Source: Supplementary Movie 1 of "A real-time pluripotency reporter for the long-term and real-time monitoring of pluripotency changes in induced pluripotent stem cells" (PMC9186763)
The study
The authors introduce Oct4, Sox2, Klf4 and c-Myc by lentivirus into mouse embryonic fibroblasts carrying an Oct4-EGFP transgene, to make induced pluripotent stem cells (Oct4-GFP miPSCs), and test their pluripotency and their capacity to differentiate in culture and in mice.

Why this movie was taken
It belongs to the test of differentiation in vitro. Oct4-GFP miPSCs were grown in suspension without LIF to form embryoid bodies, which were then plated and cultured as attached cells. The text cites the movie with observations after 21 days; the exact age and cell line of the culture filmed are not stated. The movie is a single live view that appears to be transmitted light in colour, with no fluorescence channel visible, so the EGFP reporter is not seen. No clock, scale bar or labels are visible in the frames supplied; frame interval, playback speed and magnification are not given.

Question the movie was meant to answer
What do the cells in the plated embryoid body culture do over the recording, and does their behaviour indicate what cell type they have become?

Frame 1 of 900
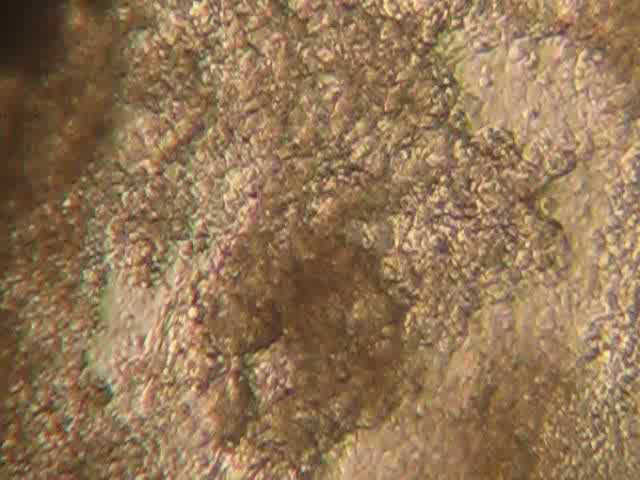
These cells descend from mouse fibroblasts that four transcription factors reset to pluripotency. Without LIF, which sustains the self-renewal programme through STAT3, such cells leave pluripotency. Grouped as embryoid bodies, they signal to one another and form derivatives of the three germ layers; once plated, they attach and spread. The culture here has become a crowded, uneven tissue: rounded, refractile cells are heaped into multilayered sheets, thinner and smoother areas lie between them, and a thick mound near the centre blocks much of the transmitted light. A sharp cleft divides that mound, and elongated cells line up along one flank, suggesting that the tissue has local organisation and perhaps carries tension. The mound may be the remaining core of an attached embryoid body, though a secondary cell pile would look similar.

Shape alone cannot identify these cells, and with no EGFP channel, loss of Oct4 expression cannot be judged. Behaviour is the better test. In other embryoid body cultures, mesoderm often yields cardiomyocytes, whose spontaneous action potentials admit calcium, drive sarcomere shortening and spread through gap junctions, so whole patches beat together. Repeated, coordinated shortening and recoil would favour that fate; slow crawling or drift would not. A single frame shows no motion, so contraction remains untested.

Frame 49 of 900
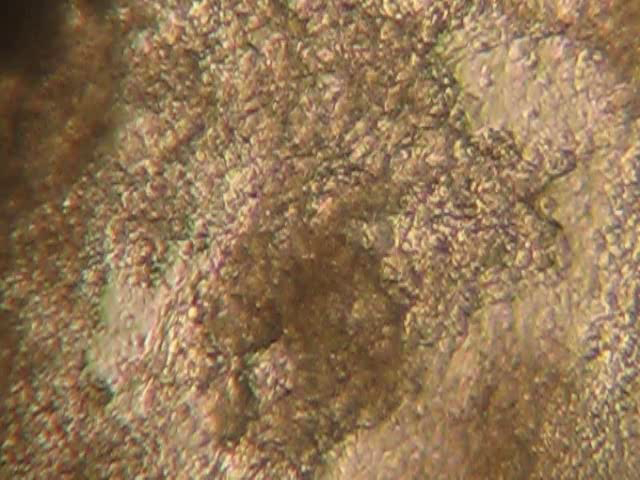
The tissue twitches once in this interval and recoils, so some of its cells are probably muscle. The heaped sheet bordering the mound lies still until about frame 30, deforms within about four frames, is most displaced near 33–35 and has largely sprung back by the mid-40s. Its parts move in different directions: the slanted cells and the dark arc at the mound's border slide toward the lobed margin, the cells on the mound's other flank slide along that flank, and the mound itself shifts about half as far as the sheet. The smooth area hardly moves. A knock to the dish would carry everything the same way, so the tissue is making the force.

The sheet leads the mound by about one frame and the flank by nearly two. Excitation may spread between coupled cells, or the sheet may shorten first and drag its neighbours. A fainter pull toward the thick dark tissue at the edge of the view peaks near 47, after most of the recoil, so it may have a separate source.

The speed and recoil rule out crawling or growth. One twitch sets no rhythm, however, so cardiomyocytes, skeletal myotubes and smooth muscle all remain possible.

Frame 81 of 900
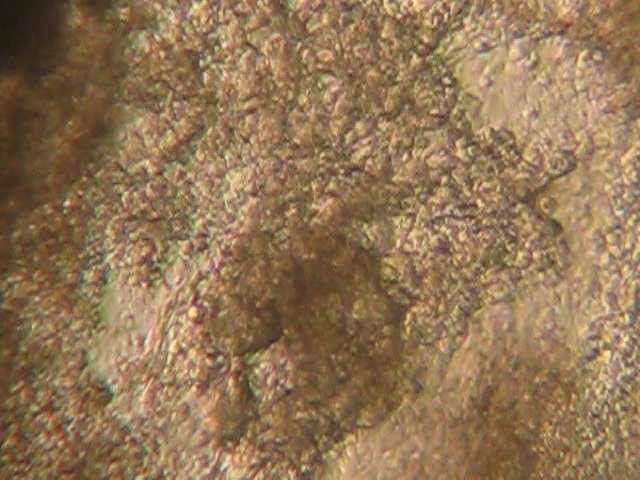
The heaped sheet bordering the mound begins a second twitch at frame 81, about 49 frames after the first. It rests through 79. By 81 the dark arc at the mound's border has broken up and the slanted cells are redrawn, because the sheet has already slid more than half its full distance toward the lobed margin. The mound, its cleft and the flank cells have hardly moved. In the first twitch these parts also started later, so their stillness here probably reflects their place in the sequence rather than firm anchoring.

A change this sudden is too fast for crawling or growth. It fits a cluster of electrically coupled cells, in which an action potential admits calcium and starts shortening almost together across the sheet. The mound and flank may follow because excitation reaches them later or because the sheet pulls on them; displacement alone cannot separate these.

The same sheet moves in the same direction as before, which already argues against a random jolt. Return to the resting arrangement and repetition at the same spacing would support spontaneously beating cardiomyocytes.

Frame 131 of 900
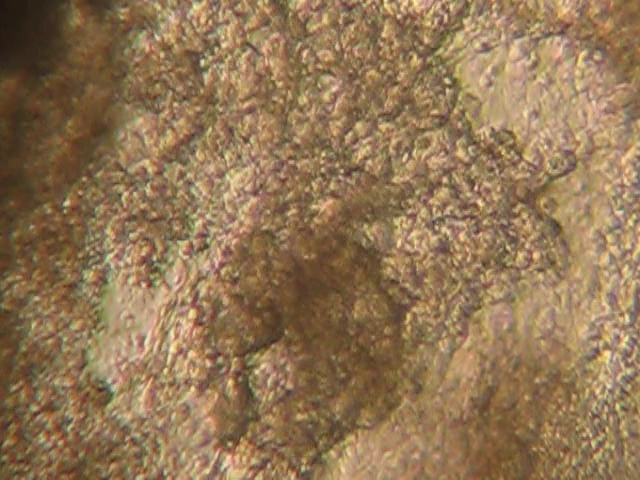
The heaped sheet completes its second beat and starts a third, which favours rhythmic contraction. The sheet is fully displaced by about 83 and the flank cells by 85, when the flank has moved further than any other part and the cleft and mound have shifted too. The sheet is halfway back by about 87 and close to its resting arrangement within another eight frames, the flank following slightly later. After a long rest the sheet moves again, and at 131 it is near full displacement, with the mound about halfway and the flank only a third of the way.

The second and third onsets are about 49 frames apart, as were the first and second. Repeated shortening, recoil and rest in the same order fits coupled cardiomyocytes: calcium entry and release probably trigger shortening, then calcium removal lets the cells relax and stretched neighbours spring back. The smooth area and the tissue around the mound's far side scarcely move, so the whole culture is not shifting.

Neither voltage nor calcium is visible, and the time scale is unknown, so the muscle type is probable rather than proven.

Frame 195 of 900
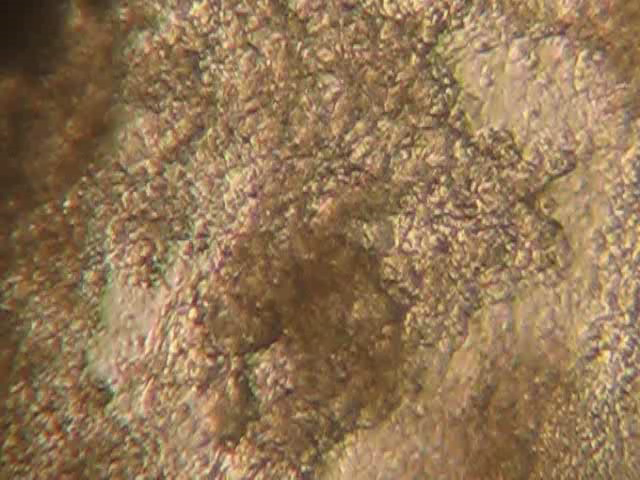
The heaped sheet finishes its third beat and contracts a fourth time, so the rhythm is now well supported. It rests until about 179, is halfway displaced by 181 and fully displaced at 183, when the slanted cells look rounded; the flank cells peak at 185. The sheet is halfway back by about 188 and almost restored at 195. Four onsets are now 49–51 frames apart, as expected if a pacemaker cell or small group repeatedly recruits coupled neighbours. The nearly identical displacement each time suggests that the same cells shorten and that stretched tissue restores them.

A second rhythm is also emerging. The tissue near the thick dark mass at the edge is drawn slightly toward it near frames 47, 89, 131 and 171, about every 41 frames. The last pull comes while the sheet is at rest, so the sheet does not cause it. Another contracting patch, in that dark tissue or just beyond the view, probably runs on its own pacemaker, which implies weak electrical coupling between the two.

Spontaneously beating cardiomyocytes are the best explanation, although sarcomeres and calcium are not seen.

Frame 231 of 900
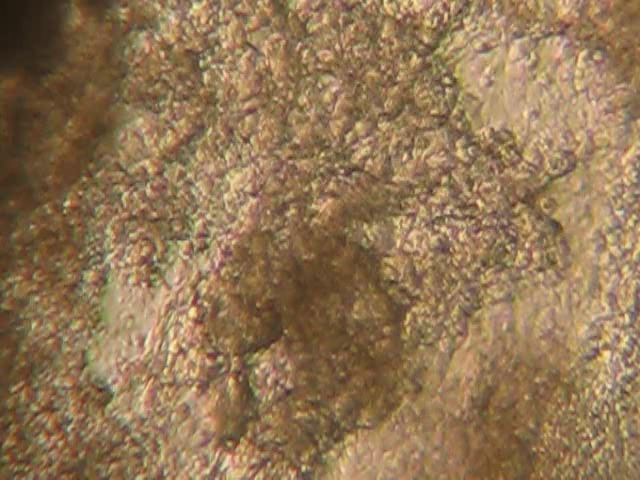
The heaped sheet begins its fifth beat, on schedule. It rests until about 229, and by 231 it has slid more than half its full distance toward the lobed margin, thinning the dark arc and redrawing the slanted cells. The mound, cleft and flank cells have barely started to move. Since they have followed the sheet in every beat so far, this frame catches early shortening rather than late relaxation.

The onset comes about 50 frames after the last. In mouse embryonic stem cell-derived cardiomyocytes, spontaneous beating needs L-type calcium channels and the sodium–calcium exchanger, and is modulated by calcium release and the pacemaker current (PMC6042741). Together such currents would slowly depolarise the membrane between beats until it fires, which would explain a long quiet phase followed by a quick twitch. Smooth muscle usually contracts more slowly, and skeletal myotubes often twitch less regularly, but without a known time scale neither is excluded.

The tissue by the dark mass at the edge is pulled again near 211, midway through the sheet's rest. The two patches therefore keep drifting apart in phase, which supports separate pacemakers.

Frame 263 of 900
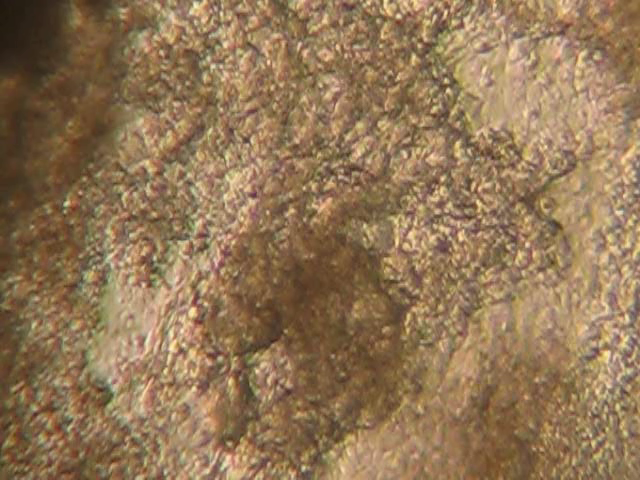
The heaped sheet completes its fifth beat and then rests. The sheet reaches full displacement at about 233 and the flank cells at 235, with the mound and its cleft carried a shorter way. By about 237–238 the sheet is halfway back and by 241 only about a tenth of its displacement remains; the flank returns last. The dark arc and slanted cells then hold their resting arrangement through 263. The twitch is as brief as the earlier ones, with displacement above half its maximum for only 6–7 frames.

In cardiomyocytes from other work, SERCA returns calcium to the sarcoplasmic reticulum and the sodium–calcium exchanger expels it; crossbridges detach, and stretched matrix and neighbours restore cell shape. That would fit this quick return and slower tail, but calcium is not visible here.

The tissue by the thick dark mass at the edge is drawn toward it near 255, about 44 frames after its previous pull and well after the sheet has relaxed. That second patch keeps its own time. If the sheet's pacemaker holds its earlier cycle, the next beat of the sheet should begin near 280.

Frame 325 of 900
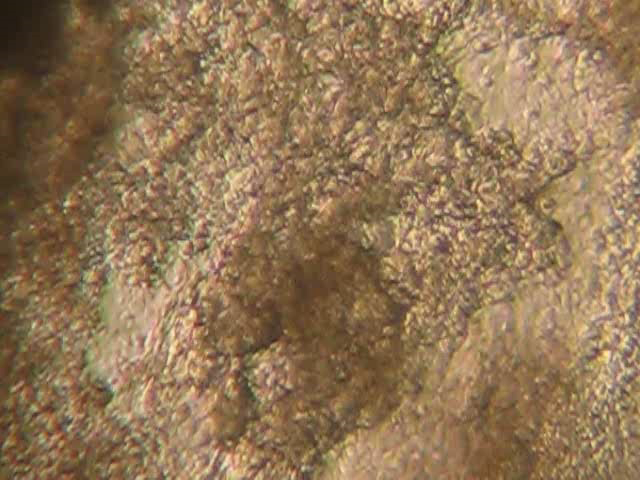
The sheet's pacemaker skips or resets here. The beat expected near 280 does not come: the heaped sheet stays at rest through 315, apart from a slight tug near 301. The sixth beat then starts near 317, again with the sheet moving before the mound and flank, and is fullest at about 319–321. At 325 the tissue is already relaxing, with the sheet about a third displaced and the flank about half. The mound moves too, as in every beat.

The onset-to-onset gap is about 87 frames, against a usual 49–51. Simple failure of one beat to spread would give two full cycles, near 100, so the pacemaker itself was probably delayed or reset. Murine cardiomyocyte cultures in other work show occasional long pauses between beats (PMC9541716).

The patch near the dark mass at the edge is not silenced: it pulls near 301, about 46 frames after its pull near 255, and this is the source of the slight tug. A break in the recording would have disturbed both rhythms, so the pause is probably real and confined to the sheet. The two patches must be poorly coupled, since the active one does not rescue the silent one. Cardiomyocytes remain the most probable fate.

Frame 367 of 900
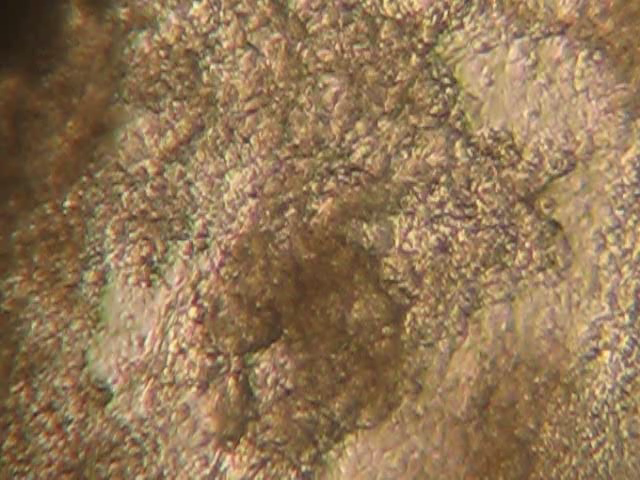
The heaped sheet finishes relaxing from its sixth beat, rests, and barely begins a seventh. At 325 it is already most of the way back, and by 331 little displacement remains, the flank cells being slightly the last to return. The lobe beside the cleft and the flank cells have moved back too, so their altered outlines at 325 came from real movement. As in earlier beats, falling calcium would release the crossbridges while stretched matrix and neighbours pull the cells to their resting shape.

The slow tail of the return may be passive creep of the tissue after active shortening has ended; the final few percent take ten or more frames. It is therefore a poor measure of how fast the muscle cells themselves relax.

At 367 the sheet has moved only about a tenth of its usual distance, while the mound and flank are still at rest. This first movement comes about 50 frames after the sixth beat began, so the old cycle resumes straight after the pause. The patch at the dark edge pulls near 343, again apart from the sheet. Cardiomyocytes remain probable.

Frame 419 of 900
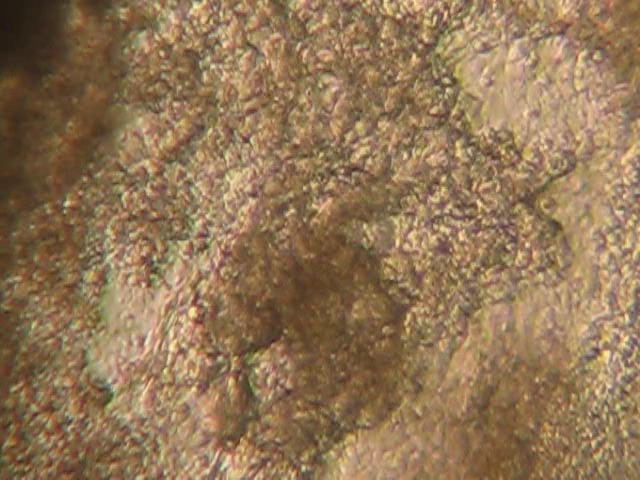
The heaped sheet makes its seventh beat and starts an eighth. The seventh rises immediately after 367: the sheet is near full displacement by 369, the flank cells follow about two frames later, and most of the displacement is gone by about 380. The tissue then rests until, at 419, the sheet has slid about a third of the way toward the lobed margin, breaking the dark arc and rounding the slanted outlines, while the mound, cleft and flank have not yet moved. An abrupt start in the sheet, before its neighbours, is what an action potential crossing coupled cells would produce.

The seventh and eighth onsets are about 51 frames apart, so the pacing is steady again after the long pause. The pause therefore did not begin a lasting irregular rhythm, and a brief disturbance of the pacemaker is a better explanation than failing cells.

The faint change near 384 is not a beat of the sheet, which is at rest then. It coincides with a pull from the patch at the dark edge, near 383, which slightly tugs the tissue between. The recurrence supports cardiomyocytes in at least the sheet.

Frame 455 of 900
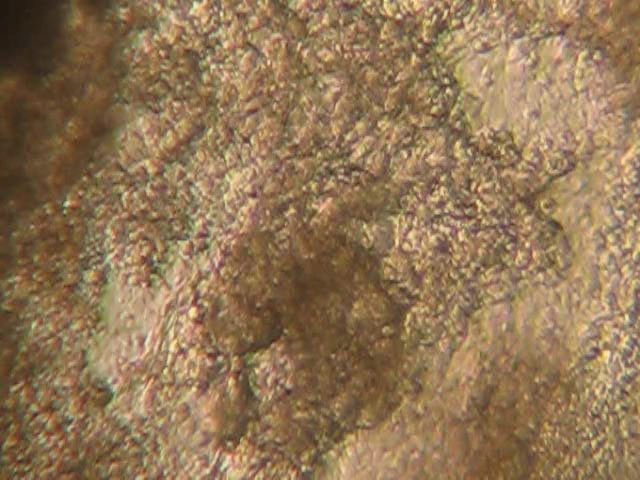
The heaped sheet completes its eighth beat and then rests. It reaches full displacement about 421–423. At 425 the sheet is still well displaced but returning, while the flank cells, which move later, are close to their furthest position. By 431 only about a tenth of the displacement remains in either, and the slanted outlines and dark arc hold their resting arrangement through 455.

This staggered order, sheet first, then mound and flank, has been the same in each beat. It fits excitation spreading from the sheet through coupled cells, but also a contracting sheet that drags less active tissue with it. Some of the delay could be mechanical, because the bulky mound lies between the sheet and the flank.

The early return of the outlines fits a short twitch in which falling calcium releases the crossbridges and stretched neighbours spring back, although calcium is not seen. No new beat appears by 455, about 35 frames after the last onset, as expected from a cycle near 50. The next should begin near 468–470. Cardiomyocytes remain the most probable fate.

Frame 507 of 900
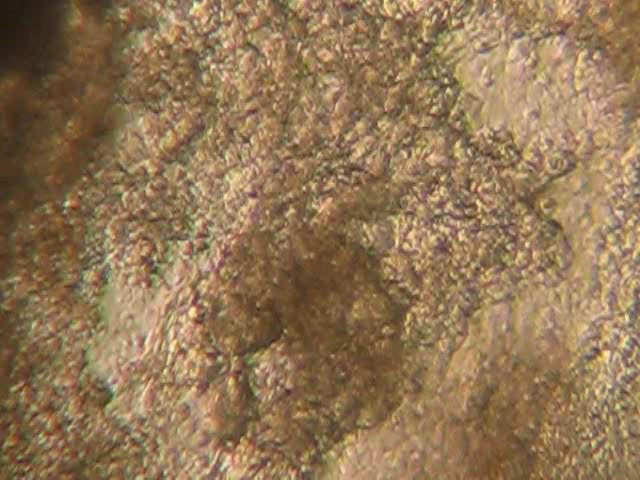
The heaped sheet makes its ninth beat, at the time expected. It rests until about 467, is fully displaced at 471 and is almost back by 481; the flank cells peak at 473 and return a little later. The resting arrangement then holds through 507. A brief shortening and quick recoil within a long rest fits an action potential and calcium transient in coupled cells, though neither is seen.

The onset is about 48–49 frames after the eighth. Apart from the single long pause, every interval so far lies between about 48 and 52 frames. That steadiness favours one dominant pacemaker site for the sheet, as does the unchanged order of movement from sheet to mound to flank; a new site elsewhere would probably change that order.

The altered look of the flank cells during the beat is a real displacement, larger than that of the sheet itself. The flank may contain contracting cells excited later, or loosely held tissue that is easily dragged. Cardiomyocytes remain the best explanation, and the next beat should fall near 517–520.

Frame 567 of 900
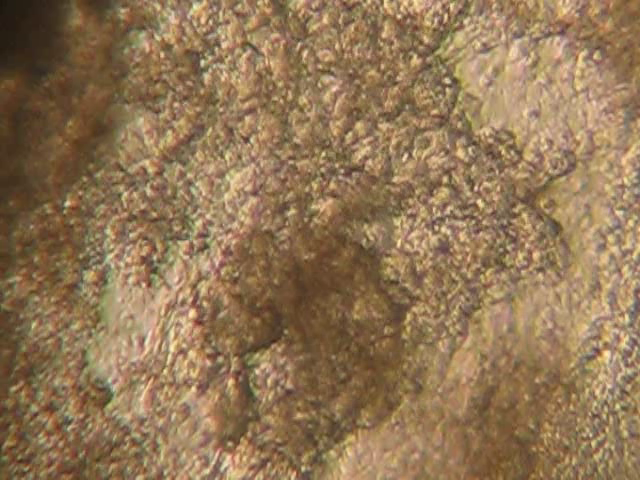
The heaped sheet beats twice here, both times at full strength. It rests through 513, begins the tenth beat near 517 and is fully displaced at 519–521. At 527 only about a fifth of the displacement remains, which is why the change looks mild there, and recovery is complete by 537. After another rest the eleventh beat starts near 566. At 567 the sheet is already near full displacement and its slanted cells look rounded; the mound is about halfway and the flank cells have only begun to move.

The two onsets are 49 frames apart, as the rhythm predicted. A pacemaker resetting after each action potential and driving coupled cardiomyocytes remains the best explanation. The repeated delay of the mound and flank also means that an image taken at onset makes them look fixed when they will soon move.

The patch at the dark edge pulls near 513 and 559, shortly before the sheet on each occasion but by a growing lead. If it drove the sheet, the lead should be constant, so the two patches probably fire independently.

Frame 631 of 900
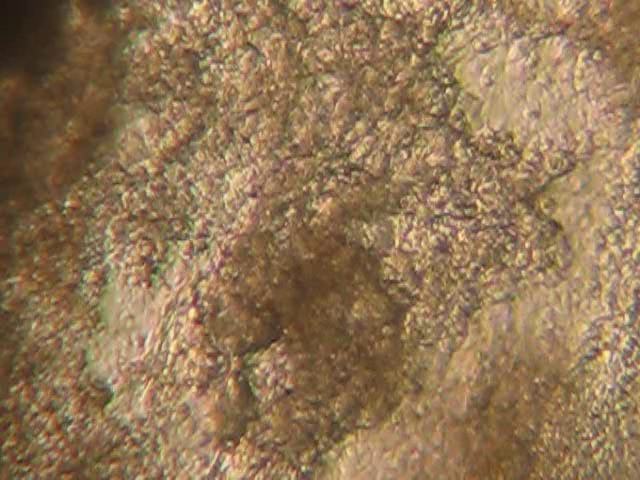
The heaped sheet completes its eleventh beat and makes a full twelfth. The eleventh is greatest at about 569 and the tissue is back in its resting arrangement by about 583. The sheet rests through 613, is fully displaced by 617–619, when its slanted cells again take on rounder outlines, and has largely returned by 625; it is at rest at 631. The flank cells also slide along the mound, and the mound shifts with them.

The sheet is beyond half its maximum displacement for only 6–7 frames of a 49-frame cycle, a short twitch within a long rest. That fits coupled cardiomyocytes that fire, shorten and clear calcium quickly, while a pacemaker depolarises slowly between beats; neither voltage nor calcium is seen. The size of the sheet's movement has varied by only a few percent from beat to beat, including the beats on either side of the long pause. The same cells therefore seem to be recruited fully each time, as expected of an all-or-none action potential in a well-coupled patch. Sarcomeres remain unseen, so the identification rests on behaviour.

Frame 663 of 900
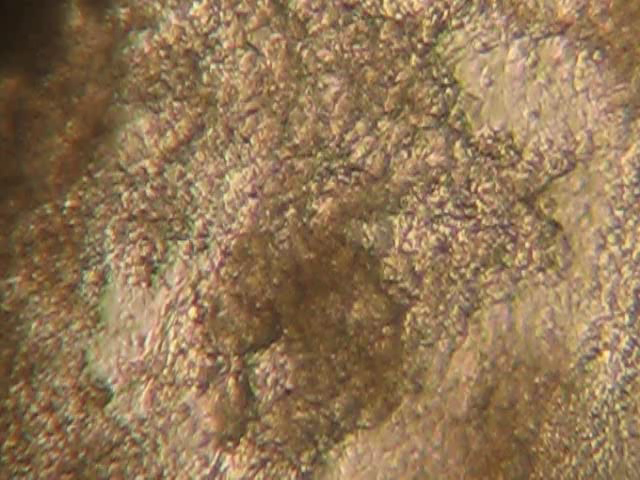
The heaped sheet rests through this whole interval. The slanted cells and the dark arc at the mound's border hold their resting arrangement from 631 to 663, and at 663 they have not measurably moved. The twelfth beat began near 615, so a 49-frame cycle would bring the next one almost immediately after this frame, and rest here is what the rhythm predicts. During such rest, pacemaker currents are probably depolarising the cells slowly toward threshold, with no visible mechanical sign.

The heaped cells beside the thick dark tissue at the edge are not at rest. They are drawn toward it near 643 and spring back, by roughly a fifth of the distance the sheet moves in its own beats. The pull reaches well into the field, faintly tugging the flank cells in the direction opposite to their movement in a sheet beat. Because it occurs midway through the sheet's rest, it must have a separate source, probably a second group of cardiomyocytes in or beyond the dark tissue.

That source has been repeating every 40–46 frames, faster than the sheet, so the two patches are not held in step by gap junctions.

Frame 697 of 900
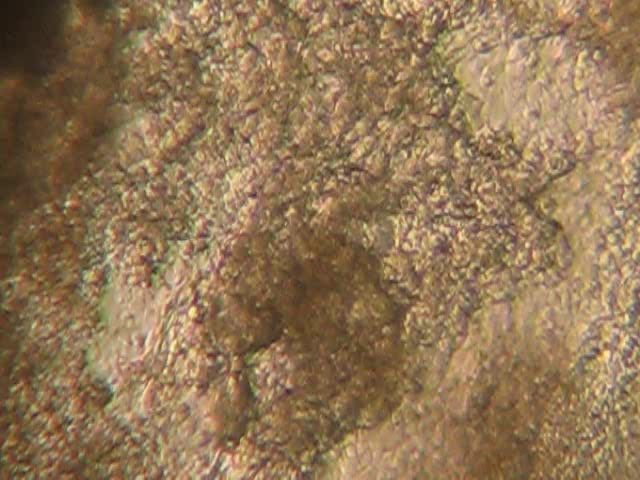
The heaped sheet makes its thirteenth beat and returns to rest. Movement starts just after 663; the sheet is fully displaced at about 667 and the flank cells at 669. The dark arc breaks up and the slanted cells are redrawn as smaller, less aligned outlines because the sheet has slid toward the lobed margin and partly deformed. The mound and its cleft are carried a shorter distance. By 675 about 15 percent of the displacement remains, and the resting arrangement holds to 697.

The onset comes about 49 frames after the twelfth, in line with the established cycle. A quick twitch, rapid recoil and long rest fit coupled cardiomyocytes in which a calcium rise briefly engages the crossbridges and stretched neighbours restore cell shape. Calcium and sarcomeres remain unseen.

The patch at the dark edge pulls near 687, after the sheet has relaxed. This is the second time its phase has come round to the middle of the sheet's rest; the first was around the long pause. This time the sheet beats normally, so an awkward phase between the two patches is not enough by itself to silence it. The next beat should begin near 714.

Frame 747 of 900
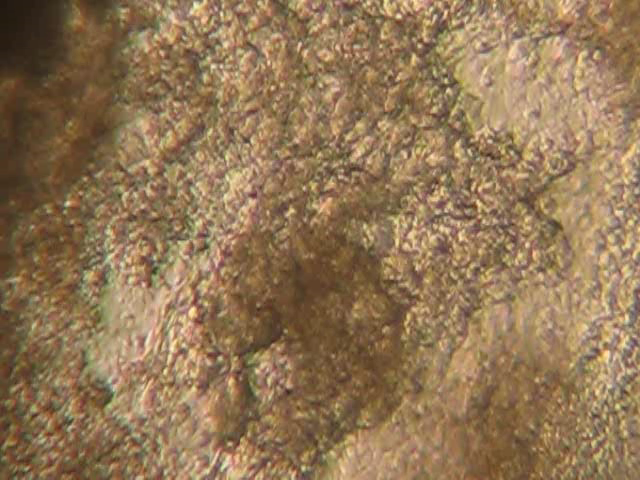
The heaped sheet, mound and flank move together in a fourteenth beat, at the time expected. The sheet starts near 714: at 715 it is about two-thirds displaced while the flank is almost still. The whole region is fullest at 717–719. By 723 the sheet is about four-fifths back and the flank more than halfway, and the resting arrangement holds from about 731 to 747. The onset follows the thirteenth by about 50 frames, which fits a pacemaker-driven twitch and quick elastic recoil in coupled cardiomyocytes.

The mound and its cleft shift about half as far as the sheet, as they have in every beat. The mound's own texture changes little while it shifts, so it is probably carried largely as a block by contracting neighbours, although cells deep within it could also shorten. The flank cells travel furthest. They may be pulled by the moving mound, since they start shortly after it, or may be contracting cells excited last.

Neither calcium nor sarcomeres can be seen, so active and passive movement cannot be separated by displacement alone.

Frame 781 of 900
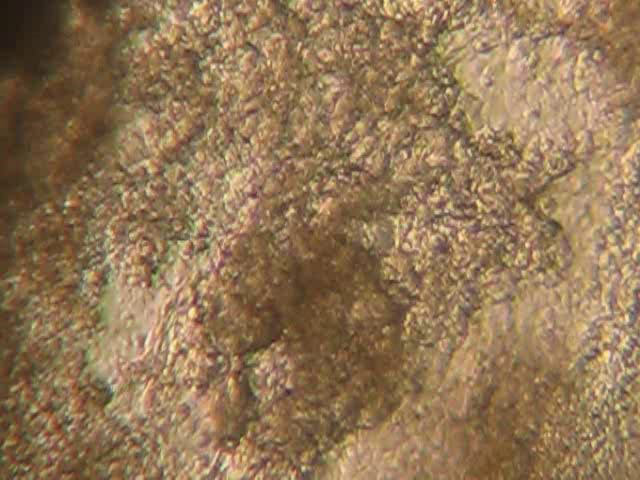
The heaped sheet twitches once more and relaxes quickly, its fifteenth beat. It rests until about 761, is fully displaced by 765, with its slanted cells rounder and less aligned, and by 771 only about a quarter of that displacement is left. The flank cells follow slightly later, and the mound shifts with them, so the beat is not confined to the sheet. By 781 the sheet is back in its resting arrangement.

The onset is about 48 frames after the fourteenth, the short end of the usual range, so the pacemaker has not changed its rate appreciably. Such steadiness fits coupled cardiomyocytes led by one dominant site, with calcium removal ending each twitch. The rounding and recoil of the same cells remain the strongest evidence; voltage, calcium and sarcomeres remain unseen.

The patch at the dark edge pulls near 779, about 48 frames after its pull near 731. Its own intervals, earlier 40–46, are therefore close to the sheet's. A weak mechanical or electrical influence between the patches is possible, but the slowing could equally arise within the edge patch itself.

